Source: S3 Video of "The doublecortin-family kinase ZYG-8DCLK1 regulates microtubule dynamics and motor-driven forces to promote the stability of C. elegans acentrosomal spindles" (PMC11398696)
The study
The authors remove ZYG-8, a microtubule-associated protein, from C. elegans oocytes, which build meiotic spindles without centrosomes. ZYG-8 carries a GFP::degron tag, so adding auxin causes its degradation. They then look at spindle shape, forces and microtubule turnover.

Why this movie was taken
It is the no-auxin control for rapid depletion in oocytes not arrested in metaphase. The oocyte comes from the ZYG-8 degron strain but was dissected into medium with vehicle only, so ZYG-8 is not depleted. Green is GFP::tubulin (microtubules of the spindle); magenta is mCherry::histone (chromosomes), which can be dim. GFP::ZYG-8 is not detectable at these settings. Single panel, spinning disk confocal, maximum intensity projection of 15 planes 1 µm apart. The printed clock runs from 0.0 to 15.0 min over 31 frames, about 0.5 min per frame (the methods state 20 s). Scale bar 5 µm.

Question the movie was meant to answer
How do the spindle and chromosomes of an unarrested oocyte behave over about 15 min when ZYG-8 is not depleted?

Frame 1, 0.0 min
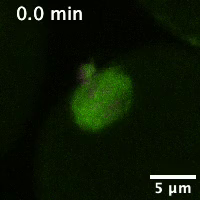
The oocyte is carrying out a meiotic division at its cortex, using a spindle with no centrosomes. In *C. elegans* oocytes, motors and microtubule-associated proteins sort microtubules into a bipolar array around the chromosomes. In anaphase, microtubules fill and lengthen between the separating sets, helping to push them apart; one set is discarded in a polar body, and the egg keeps the other. ZYG-8 is a microtubule-binding kinase-family protein. Because this oocyte received no auxin, it should retain ZYG-8, providing the baseline for how an unarrested spindle behaves.

Here the oocyte has concentrated tubulin in one broad, rounded body, about 7.5 by 5 µm, against its surface and far above the dim cytoplasmic pool. Its long axis lies nearly parallel to the cortex and its ends are not focused into clear poles. Faint, patchy histone signal lies in a line across the middle of that axis, from the cortical side to the inner side, where tubulin is poorer. Chromosomes gathered in a plate across the spindle would look like this, so metaphase is the likelier stage. Two separated sets should lie apart along the long axis, not across it.

A small bud outside the cortex contains both histone and tubulin, and is probably a polar body. If it is the first, this is meiosis II; one still forming would mean meiosis I. The weak histone signal and the projection leave both readings open.

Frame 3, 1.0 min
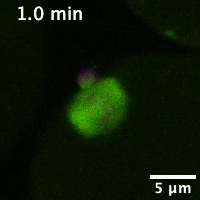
The oocyte's microtubules are becoming denser at the two ends of the spindle's long axis, which lies roughly parallel to the cortex. Tubulin brightens at one end by 0.5 min and at both by 1.0 min. Motors and crosslinkers may be gathering microtubules toward broad acentrosomal poles, although a slight turn of the spindle could also make the ends brighter in projection.

Histone signal runs across the spindle's middle at close to a right angle to the long axis, and by 1.0 min it also fills the centre of that line. The tubulin-poor patches on the cortical and inner sides are probably the two ends of this one chromosome array, so the metaphase plate reading gains support. Nothing moves apart along the axis, and the spindle, still a little over 7 µm long, does not elongate.

The outer body keeps its histone and some tubulin and stays at the cortex beside the spindle. It is probably the first polar body, making meiosis II metaphase the likelier stage, but dim histone leaves this unproven.

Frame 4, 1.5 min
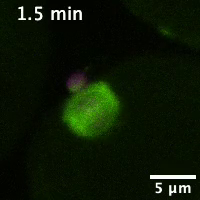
The oocyte holds its spindle in a bipolar, metaphase-like state. Tubulin now forms two broad bands at opposite ends of the long axis, the one farther from the polar body being sharper than before. Between them the histone signal forms one band across the axis and is now brightest at the spindle's centre, as expected for chromosomes gathered in a single plate and not for two sets moving toward the poles.

The spindle looks slightly shorter, about 6.7 µm where it was a little over 7 µm. *C. elegans* meiotic spindles are known to shorten before they rotate and enter anaphase (PMC10775986), but a small tilt in depth would look the same in projection, so this is not yet evidence of that transition.

The polar body moves about 1 µm along with the spindle, mostly as shared drift of the oocyte or its cortex. Its histone brightens slightly while its tubulin stays the same, so it is probably coming further into the imaged depth.

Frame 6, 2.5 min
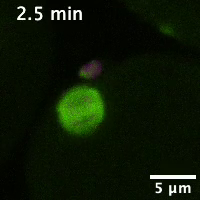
The oocyte is shortening its spindle, rounding it and turning it away from the cortex, and the chromosome plate breaks up as it does so. The long axis falls from about 6.7 to 5.7 µm by 2.5 min. The dense tubulin band along it swings from about 10° off the cortex at 2.0 min to roughly 30° off at 2.5 min. Through 2.0 min the histone still lies across this axis, but at 2.5 min it no longer does: its faint signal is stronger toward the two ends of the band than at the centre. In other *C. elegans* oocytes, APC-dependent shortening is followed by rotation while the chromosomes start to separate (PMC10775986), and this is probably that transition. A spindle tipping toward the viewer would also look short and round.

Two tubulin-poor strips now flank the dense band. They carry less histone than the ends of the band do, so they are probably thinner sides of the spindle and not chromosome rows.

The polar body shifts about 2 µm relative to the spindle and leaves a narrow gap beside it, so the oocyte surface, the spindle or both have turned. It keeps a tubulin-rich edge.

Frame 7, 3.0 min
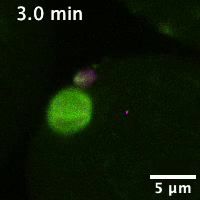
The oocyte has probably just entered anaphase, with its chromosomes in two groups along the spindle's axis. Histone signal now sits at both ends of the dense tubulin band, about 2.5 µm apart, and is weak at the centre, where the single plate lay a minute earlier. Both the band and the line joining the two groups point about 50° away from the cortex, so the spindle axis has turned a further 20° or so since 2.5 min. The cortex beside it keeps nearly the same orientation, so the oocyte has not simply spun in the plane of view. Rolling in depth could still contribute, and the dim histone keeps the timing approximate.

The spindle stays short and rounded, about 5.5 by 5 µm. The strips that flank the band, one inner and one nearer the polar body, remain poorer in tubulin and carry little histone, so they are not the separated chromosomes.

The spindle moves about 1.2 µm, away from the side to which the polar body shifts by about 0.5 µm, so the two keep turning relative to each other. The polar body retains both histone and tubulin. An isolated histone-channel speck in the cytoplasm appears only in this frame and is probably noise, not a lost chromosome.

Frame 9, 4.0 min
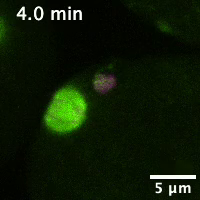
The oocyte is packing its microtubules more densely between and around two chromosome groups while the spindle keeps turning toward the cortex. Mean tubulin signal rises by about a fifth between 3.0 and 4.0 min in a body of nearly unchanged size, most strongly in the core. In other *C. elegans* meiotic spindles, microtubule number and density rise in early anaphase as the spindle shortens (PMC8225387), and the same is probable here. Histone-positive areas lie on the cortical and inner sides of that core with almost no histone between them, which favours anaphase. The line joining them has turned about another 15° and now points roughly 70° away from the cortex.

The groups stay about 2.6 µm apart, so they are not yet being pushed further apart, and an oblique view could hide part of the distance.

The polar body moves about 2 µm while the spindle moves only about 0.5 µm, so shared drift cannot explain this step. The polar body now overlaps the oocyte's faint outline, probably lying on its near or far surface, so its earlier appearance outside the cortex depended on viewing angle. Rolling of the oocyte, or sliding of the polar body over it, would explain the shift; rolling would also change how the spindle projects.

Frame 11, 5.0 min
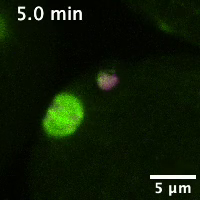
The oocyte looks more clearly to be in early anaphase, with one chromosome set approaching the cortical edge of the spindle. By 4.5 min, the tubulin outline begins to dent on that side, and by 5.0 min, a histone-positive, tubulin-poor patch sits in a clear notch. The densest microtubules remain between it and the inner patch, and histone there is close to absent. In other *C. elegans* oocytes, pole microtubules are lost in anaphase while those between the chromosome sets persist, leaving the sets at the spindle's ends; the notch may reflect such a loss.

The line joining the sets turns about 10° more and now stands about 80° from the cortex, so the spindle has almost completed its turn to perpendicular. The sets do not separate further: they stay about 2.5 µm apart, and dense tubulin still flanks them, so an oblique view of a shortened spindle is not fully excluded.

The spindle and polar body separate by about 1 µm, so the oocyte surface or spindle is probably still turning. The polar body's histone mass looks more compact, beside a faint tubulin-rimmed space, consistent with condensed chromatin within a small cell.

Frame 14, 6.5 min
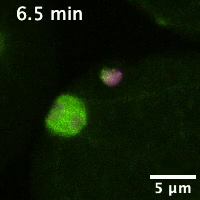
The oocyte has begun to dismantle part of its spindle while two chromosome sets sit on opposite sides of a microtubule-filled body, one along the cortex and one facing the cytoplasm. Total tubulin signal in the spindle falls by about a quarter between 5.0 and 6.5 min. The cytoplasm and polar body do not dim, so bleaching is unlikely. Elsewhere, *C. elegans* meiotic spindles also lose microtubules in mid anaphase after an early rise (PMC8225387). Both histone-positive, tubulin-poor areas become clearer by 6.0 to 6.5 min, the cortical one as a strip along the surface. Chromosomes probably exclude microtubules there, while the array between them would keep the sets apart.

The axis through the two sets is now close to perpendicular to the cortex and has nearly stopped turning. Segregation has not advanced: the areas stay about 2.4 µm apart, and the spindle rounds to about 5 by 4.5 µm instead of lengthening. The cortical notch fills to a flat edge, so it is weak evidence for pole-microtubule loss on its own.

The polar body keeps its histone and nearly the same distance from the spindle, so the relative turning has largely paused.

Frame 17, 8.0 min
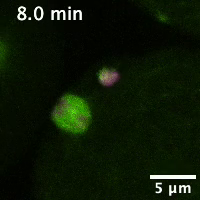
The oocyte keeps the two-set arrangement and goes on losing microtubules around it. Total tubulin signal falls by nearly another third from 6.5 to 8.0 min, while the cytoplasmic signal holds steady. By 8.0 min the cortical histone-positive area reaches the very edge of the tubulin body, with few microtubules left outside it. The inner area is also distinct, and the densest tubulin again lies between them. This fits anaphase, in which microtubules outside the chromosomes disappear while the central array persists and can push the sets apart. Tubulin also thins on the flank farther from the polar body, so the spindle loses part of its rounded outline, probably as lateral microtubules disassemble.

Actual separation remains minimal: the areas are still roughly 2.5 µm apart and the spindle about 4.5 µm across. The chromosomes are therefore waiting at the ends of a shrinking array, and the pushing phase has not visibly begun. The axis through them stays close to perpendicular to the cortex.

The spindle moves about 0.6 µm toward the polar body, which shifts about 0.4 µm the other way by 8.0 min. The pause in relative movement noted at 6.5 min was therefore brief, and the oocyte surface or spindle is probably still turning a little.

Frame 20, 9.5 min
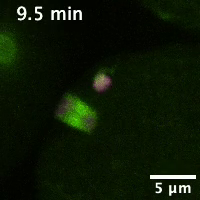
The oocyte has its microtubules confined more and more to the space between two chromosome sets, and those sets begin to part. Tubulin disappears from the flanks and from beyond the chromosomes, so the rounded body, about 4.5 µm wide, becomes a straight-sided barrel about 3 µm wide by 9.5 min. The histone-positive areas cap its ends, one against the cortex and one facing the cytoplasm. In other *C. elegans* oocytes, pole microtubules are lost in early anaphase while the central array persists and pushes the chromosomes apart (PMC5684144); the same is probably happening here, with ZYG-8 present.

The sets move from about 2.5 to 3.0 µm apart in 1.5 min, a slow but steady widening after several minutes without any. This probably marks the change from spindle shortening to spindle elongation. The axis keeps its angle while the sets part, so turning in the plane of view does not explain the widening, though a change of tilt in depth could add to it. Because the barrel narrows progressively with both ends exposed, anaphase is now clear.

The polar body comes about 1.4 µm closer to the spindle, so the oocyte surface or spindle is still turning. Its persistence beside this new division supports meiosis II.

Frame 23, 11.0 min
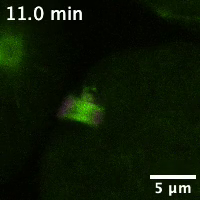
The oocyte has moved further into anaphase, with its chromosome sets capping the two ends of a narrowing microtubule array. Histone and tubulin overlap less at the cortical end, where the chromosomes form a bar against the surface with almost no microtubules beyond it. The inner set forms a similar but less exposed cap. The sets are about 3.4 µm apart, up from 3.0 µm, so separation is real but slow; microtubules sliding or growing between them probably drive it. The barrel also thins toward 2.5 µm and turns by roughly 10°, which could account for part of the apparent widening.

The polar body shifts about 2 µm until it meets or overlaps the spindle in projection. Its histone drops abruptly between 10.0 and 10.5 min while some tubulin remains. Bleaching is unlikely, because the spindle's histone persists; its chromatin has more likely rolled out of the imaged depth, although sudden dispersal cannot be excluded.

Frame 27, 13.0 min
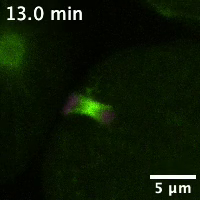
The oocyte is now elongating its anaphase spindle, with the two chromosome sets being carried apart by the microtubules between them. Their centres go from about 3.4 to 4.0 µm apart over two minutes, and the array's angle barely changes, so turning is a poorer explanation than at 11.0 min. Both sets shift in the same direction, but the inner one moves farther, so true separation adds to a shared drift. Sliding and growth of overlapping microtubules could supply the push.

Tubulin thins beside the cortical set and concentrates in the middle, where the peak signal rises by about a third and the sides curve inward to a waist of about 1.5 µm, against about 2 µm nearer the sets. This suggests a denser central overlap zone; an unlabelled contractile ring could also be starting to squeeze, but no cortical furrow is visible. The inner set rounds up by 12.0 min and protrudes from the array, while the cortical set stays bar-shaped.

The polar body's tubulin fades steadily to a wisp, which fits it leaving the imaged depth.

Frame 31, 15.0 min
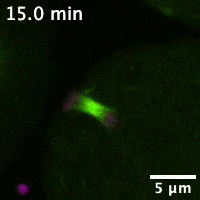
The oocyte continues anaphase to the end of the movie, with its central microtubules carrying the chromosome sets from about 4.0 to 4.6 µm apart. The cortical set barely moves while the inner set goes deeper into the cytoplasm, as expected if sliding, growing microtubules push against a set held at the surface. The axis turns only about 5°. Tubulin stays concentrated in the middle of the array, which is still waisted: it narrows to about 1.3 µm at its centre and stays about 1.8 µm wide near the sets. A dense central overlap zone would explain this. A squeezing ring remains possible but unproven, because it is not labelled and no cortical furrow appears; polar body extrusion is not seen.

A histone-positive body appears outside the oocyte at 14.0 min, just as a neighbouring tubulin-rich cell vanishes, so the imaged depth probably shifted. The body lies about 11 µm from the spindle, so it need not be the lost polar body.

With ZYG-8 not depleted, this oocyte goes from a metaphase-like spindle lying along the cortex to a short, rounded one that turns to face it, and then to an elongating anaphase array with two separated chromosome sets.

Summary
The *C. elegans* oocyte divides its chromosomes at the cortex with a centrosome-free spindle. From 0.0 to 2.0 min the spindle, at first about 7.5 by 5 µm, lay nearly parallel to the cortex with its histone in one band across the long axis, so it was probably in metaphase. It then shortened and rounded. By 3.0 min the histone lay in two groups along the spindle's axis, so anaphase probably began between 2.0 and 3.0 min. Over the same minutes the axis turned away from the cortex, from about 10° off parallel at 2.0 min to about 50° at 3.0 min and 80° at 5.0 min. Tubulin grew denser until about 4.5 min, then fell by about two-thirds by 10.0 min as the flanks and outer ends disappeared. The sets stayed about 2.5 µm apart from 3.0 to 8.0 min, capping a 3 µm wide barrel by 9.5 min. They then moved from 2.5 to 4.6 µm apart by 15.0 min, probably pushed by sliding and growing microtubules in a waisted central array. A neighbouring polar body suggests meiosis II.

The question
The movie answers most of this for one oocyte. With ZYG-8 not depleted, the spindle is bipolar with its chromosomes in a plate (1.0 to 1.5 min), shortens and turns from parallel to nearly perpendicular to the cortex (2.0 to 5.0 min), loses its outer microtubules (5.0 to 10.0 min) and elongates as an intact central array between two chromosome sets (8.0 to 15.0 min). The later frames are clear: the sets part at about 0.3 µm/min, and the array neither splits nor bends sharply. Dim histone makes anaphase onset approximate, and rolling of the oocyte in depth may add to the apparent rotation. The movie ends before polar body extrusion. One control oocyte cannot show what ZYG-8 does; that needs auxin-treated oocytes and several controls.

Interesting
1. The chromosome sets wait about 2.5 µm apart for some five minutes before they are pushed further, while the spindle loses microtubules around them. In another study, a pause between shortening and elongation appeared when ZYG-8 was depleted and was not typical of controls (PMC10775986). The degron tag, dissection or light could cause it here, or a tilted view could hide slow separation. Moderate confidence in the plateau, low in the cause. Test: compare untagged and tagged oocytes in 3D, in the uterus and dissected.

2. The two ends differ: from 12.0 min the inner set is round while the cortical set stays bar-shaped, and tubulin thins beside the cortical set. The cortex may hold that set and alter nearby microtubules. Low to moderate confidence, because viewing angle affects shape. Test: image brighter histone in 3D, and compare with spindles experimentally kept away from the cortex.

3. The presumed polar body moves around the spindle during the same minutes in which the spindle axis turns, then loses its histone signal between 10.0 and 10.5 min. Cortical flow or oocyte rolling could move it and take it out of the imaged depth. High confidence in the shift, low in the cause. Test: deeper stacks with membrane and cortical actin markers.

